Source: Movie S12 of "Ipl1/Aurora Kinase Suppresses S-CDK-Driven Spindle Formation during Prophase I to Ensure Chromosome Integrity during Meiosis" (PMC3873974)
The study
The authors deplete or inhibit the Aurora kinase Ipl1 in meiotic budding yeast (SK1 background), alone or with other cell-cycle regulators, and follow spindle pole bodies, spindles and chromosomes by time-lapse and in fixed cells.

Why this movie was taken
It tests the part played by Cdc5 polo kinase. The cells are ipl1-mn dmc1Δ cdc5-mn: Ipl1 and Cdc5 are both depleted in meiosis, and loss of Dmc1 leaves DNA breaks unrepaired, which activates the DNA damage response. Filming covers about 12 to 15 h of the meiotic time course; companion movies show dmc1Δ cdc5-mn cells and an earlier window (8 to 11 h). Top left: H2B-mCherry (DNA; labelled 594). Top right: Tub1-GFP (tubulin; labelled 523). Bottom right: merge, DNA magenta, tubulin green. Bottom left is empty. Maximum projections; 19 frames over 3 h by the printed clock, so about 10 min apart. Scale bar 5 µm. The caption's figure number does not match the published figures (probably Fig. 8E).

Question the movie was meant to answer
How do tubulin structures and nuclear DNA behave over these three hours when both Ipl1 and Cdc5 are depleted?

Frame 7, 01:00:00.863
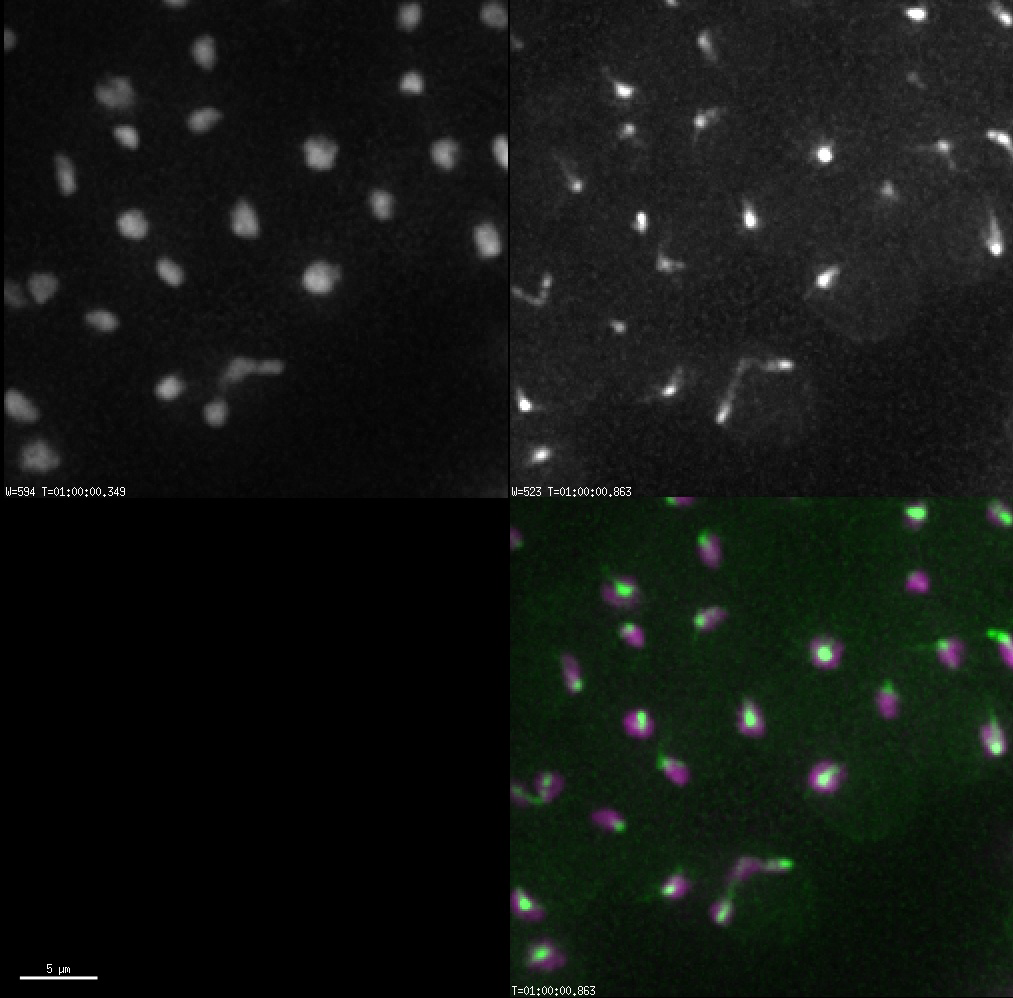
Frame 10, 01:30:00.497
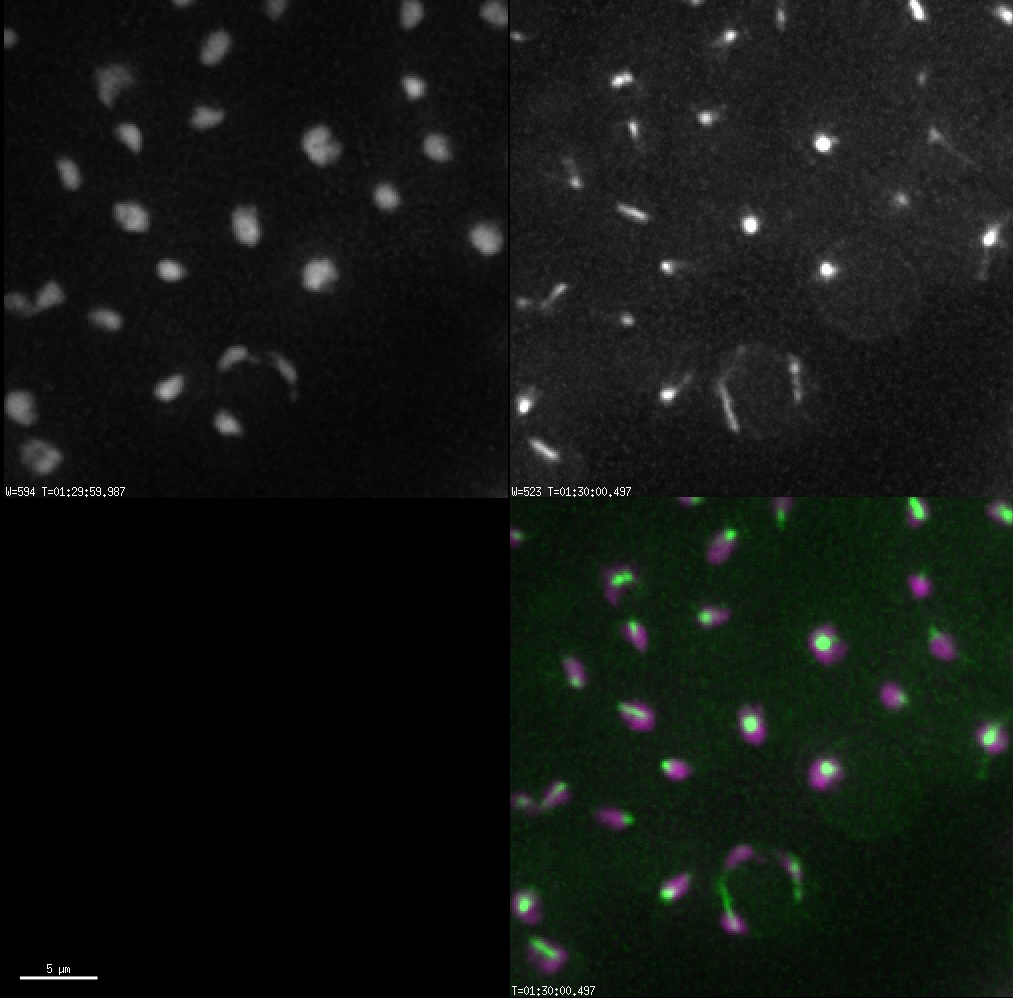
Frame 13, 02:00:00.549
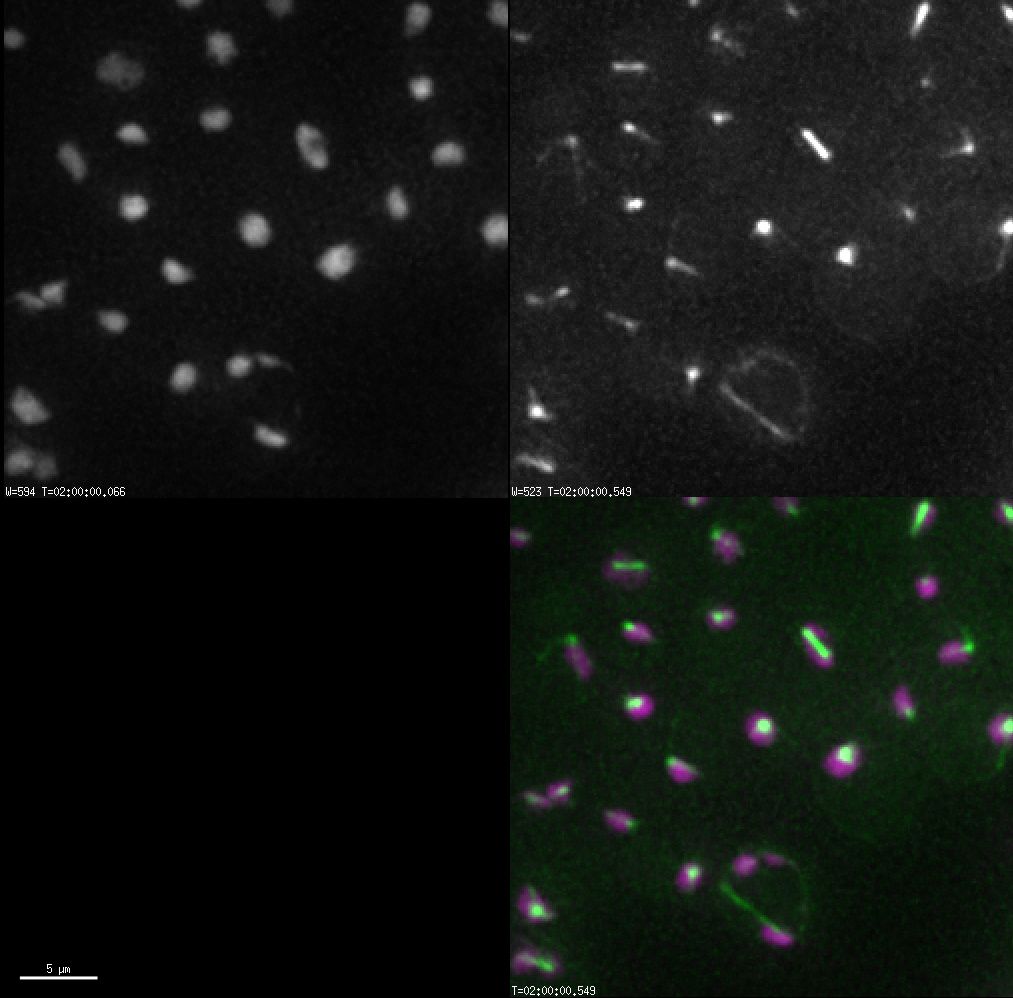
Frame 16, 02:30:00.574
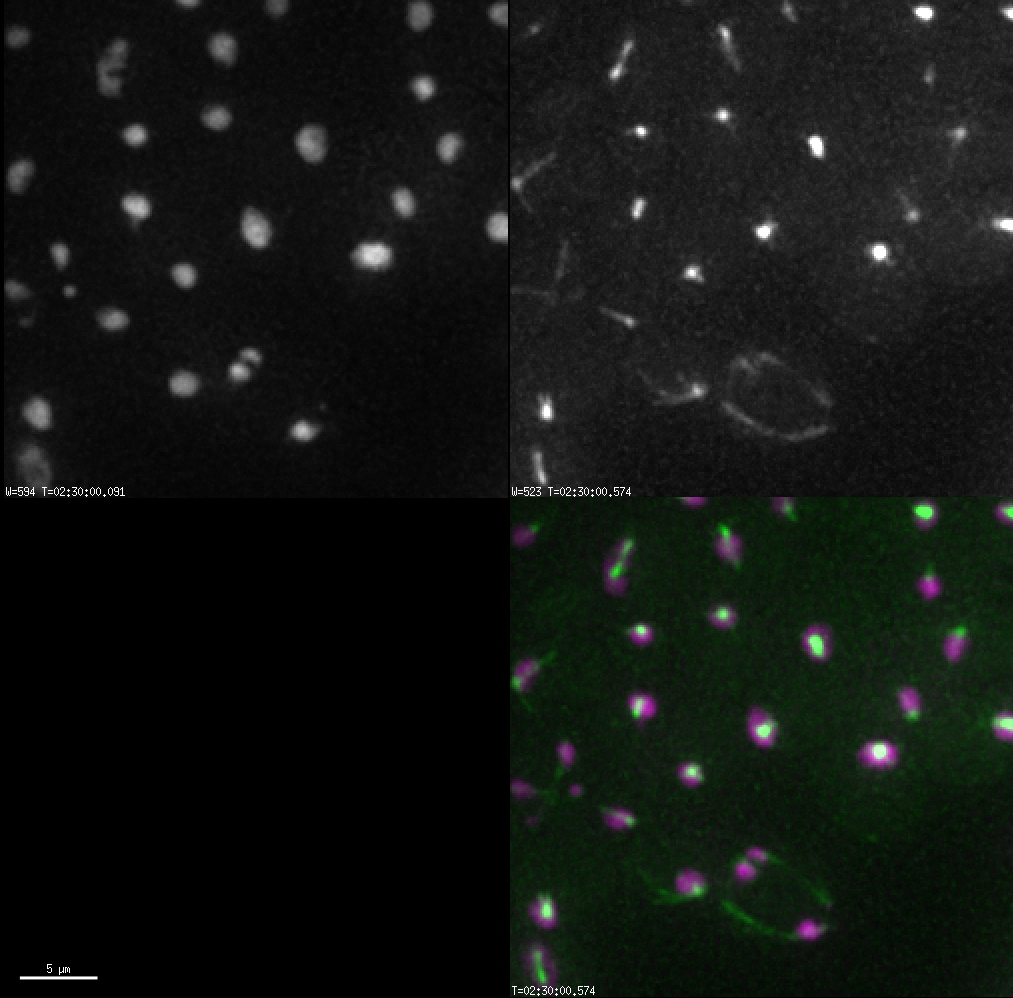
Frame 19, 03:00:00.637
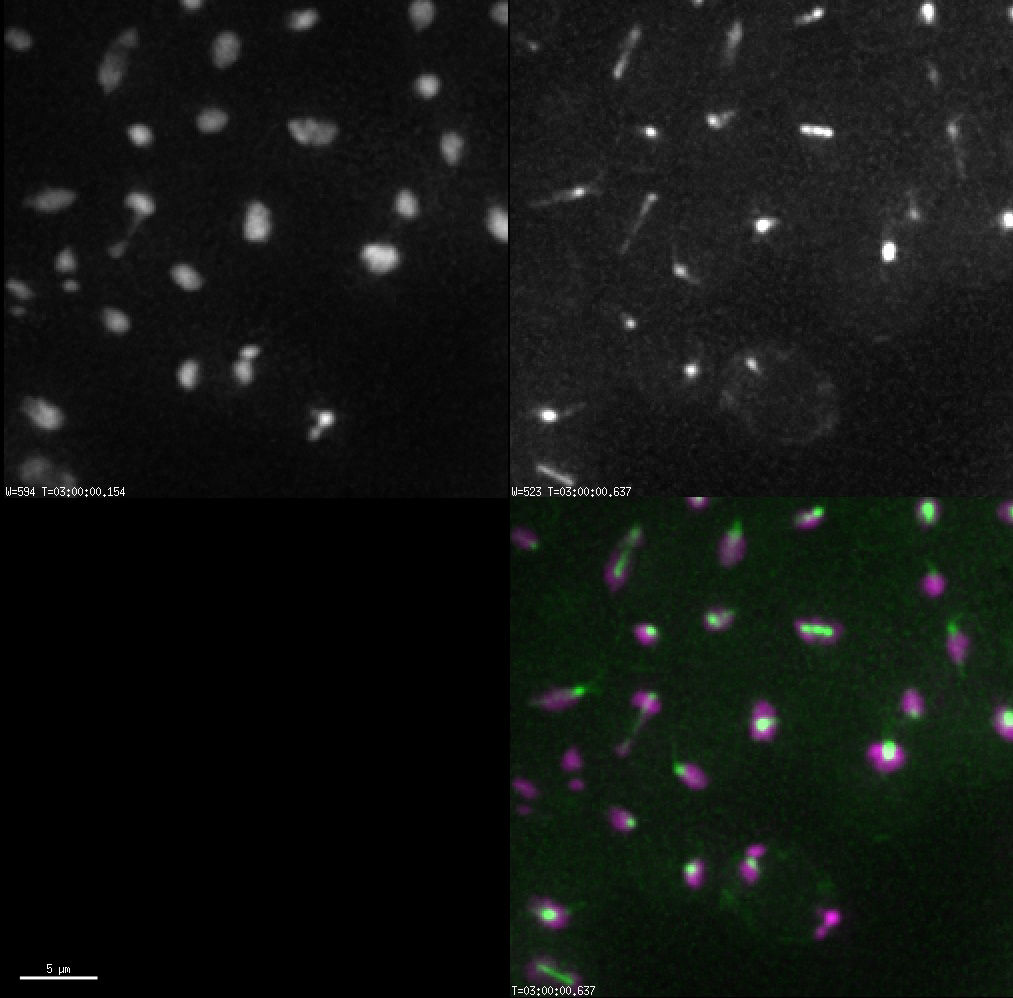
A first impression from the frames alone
A bundle of about 6 to 7 µm with DNA at only one end becomes part of a peripheral tubulin loop that outlasts chromosome movement. Seen: from 01:40 one bar lengthens along one side of the cell with a DNA mass at only one end. Fainter curved microtubules follow the opposite rim, so that by 01:50 to 02:40 tubulin outlines much of a closed loop that later looks oval. The other two DNA masses stay together across the cell. Inference: the bundle may be an overlap array elongating without chromosome load, one pole having lost its chromosomes, or a cytoplasmic bundle guided by the cortex. The DNA-free end is the unusual part, since a nuclear spindle should end in a nuclear lobe carrying some chromatin.

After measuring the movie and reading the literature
Late yeast spindle sends DNA to one end
In one yeast cell lacking two cell-division kinases, a late microtubule bundle grew from about 2 to 7 µm with almost no detectable DNA at one end, and together with a second, very uneven array it lined the inside of the cell for about an hour before dissolving.

The tests that would settle this (a spindle pole body marker at the DNA-free end, nuclear-envelope and membrane markers, z-stacks, more cells) cannot be run on these movies. The loop occurs in 1 of 3 cells seen to separate DNA masses, and the claim that it outlasts chromosome movement came out false.

The cell first divides its DNA on a three-pointed tubulin array (frames 6-8), leaving lower, upper and right-hand masses. At frame 9 new short bright bars sit on the lower and right masses. This resembles a second round of spindle formation, but could equally be extra poles.

The lower bar is the reported bundle. It grows from 2.0 µm at frame 9 to 6.2 µm at frame 14 and about 7.4 µm at frame 16. From frame 10 its free end holds under 1% of the H2B signal of the mass at its other end; two of nine frames are about 3 SD above blank, probably from a neighbouring nucleus, and at frame 9 the bar still lies over DNA. A tiny DNA dot near the far end of the opposite arc is detected, so small amounts are visible in this projection, though the aperture differed.

The loop is a composite of this bundle, a second curved array from the right-hand mass, and fainter segments. Tubulin rises above the cell interior in 53-66 of 72 directions in frames 12-18, against 15 at frame 4, inside the soluble-GFP edge. Parts of the second arc are weak, and the bundle itself dips near 3-4 µm. The lower mass still moves up to frame 19, when the loop has mostly dissolved.

The best explanation is an elongating late anaphase array with almost all chromatin at one pole, bent by the cell boundary. Ipl1 is needed for biorientation in both meiotic divisions, so uneven segregation is expected; cause and pole identity are untested here. A remnant of the first array, or cytoplasmic microtubules, is not excluded. Against generality, another elongating S12 cell has DNA at both ends.

In S13 one cell shows DNA-poor arms after separation, without a loop. S7, S10 and S11 showed no comparable stage.

The source paper reports elongation before disassembly and multipolar spindles and plots spindle versus dot. In what I read it does not mention the DNA-free end or loop. Ten searches found no such report, within open papers and mostly titles and abstracts. I rate this a single-cell example of a known kind.

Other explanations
1. About 20%: a remnant of the first tripolar array, or two arrays end to end, with its other pole still linked to the upper mass. For: the faint segment in frames 8-12 and the dip along the bundle. Against: the bar is a separate bright object at frame 9, grows more than threefold, and its end stays 0.8-1.8 µm from DNA.
2. About 15%: cytoplasmic or cortical microtubules from an SPB at the DNA mass. For: peripheral course, frayed ends in frames 16-18. Against: bright, straight and bar-like in frames 9-13, with growth coupled to DNA movement. Not excluded without a nuclear marker.
3. About 5%: projection or edge artefact. Against: maximum projection, no rim at frame 4, ring inside the soluble-GFP edge.

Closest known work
Nearest: PMC3873974 (source, opened): same cells, elongation then disassembly with separated DNA, multipolar spindles. Left as new: only the single-cell detail of a DNA-free end and a peripheral loop.
PMC5733479 (review, passages opened): Ipl1 needed for biorientation of homologs and of sisters and for error correction. Consistent with uneven segregation; no cdc5-mn dmc1Δ cell and no loop in the passages read.
PMC3166035 (Shirk 2011, SPB cohesion): not available; known from title and citation.
PMC2584027 (septins on meiotic microtubules, excerpts opened): background on meiosis II; no loop in the passages returned.
PMC10621906 (abstract opening only, not opened): meiosis with anaphase defects in another genotype.

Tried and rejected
Panel offset: H2B aligned to tubulin by a 4 px shift before measuring. Repeated frames: none, consecutive differences 4.4-5.6. Soluble edge signal: rejected. Loop widths in frames 16-18 (7.9-8.4 µm) may include the neighbour cell and are not used. An early-disc half-maximum mask failed (it filled the crop) and is not used; the radial profile is. Template matching of S13 into S12 was uninformative. The second dividing S12 cell has faint tubulin among four unequal masses in frames 15-17 and no loop.

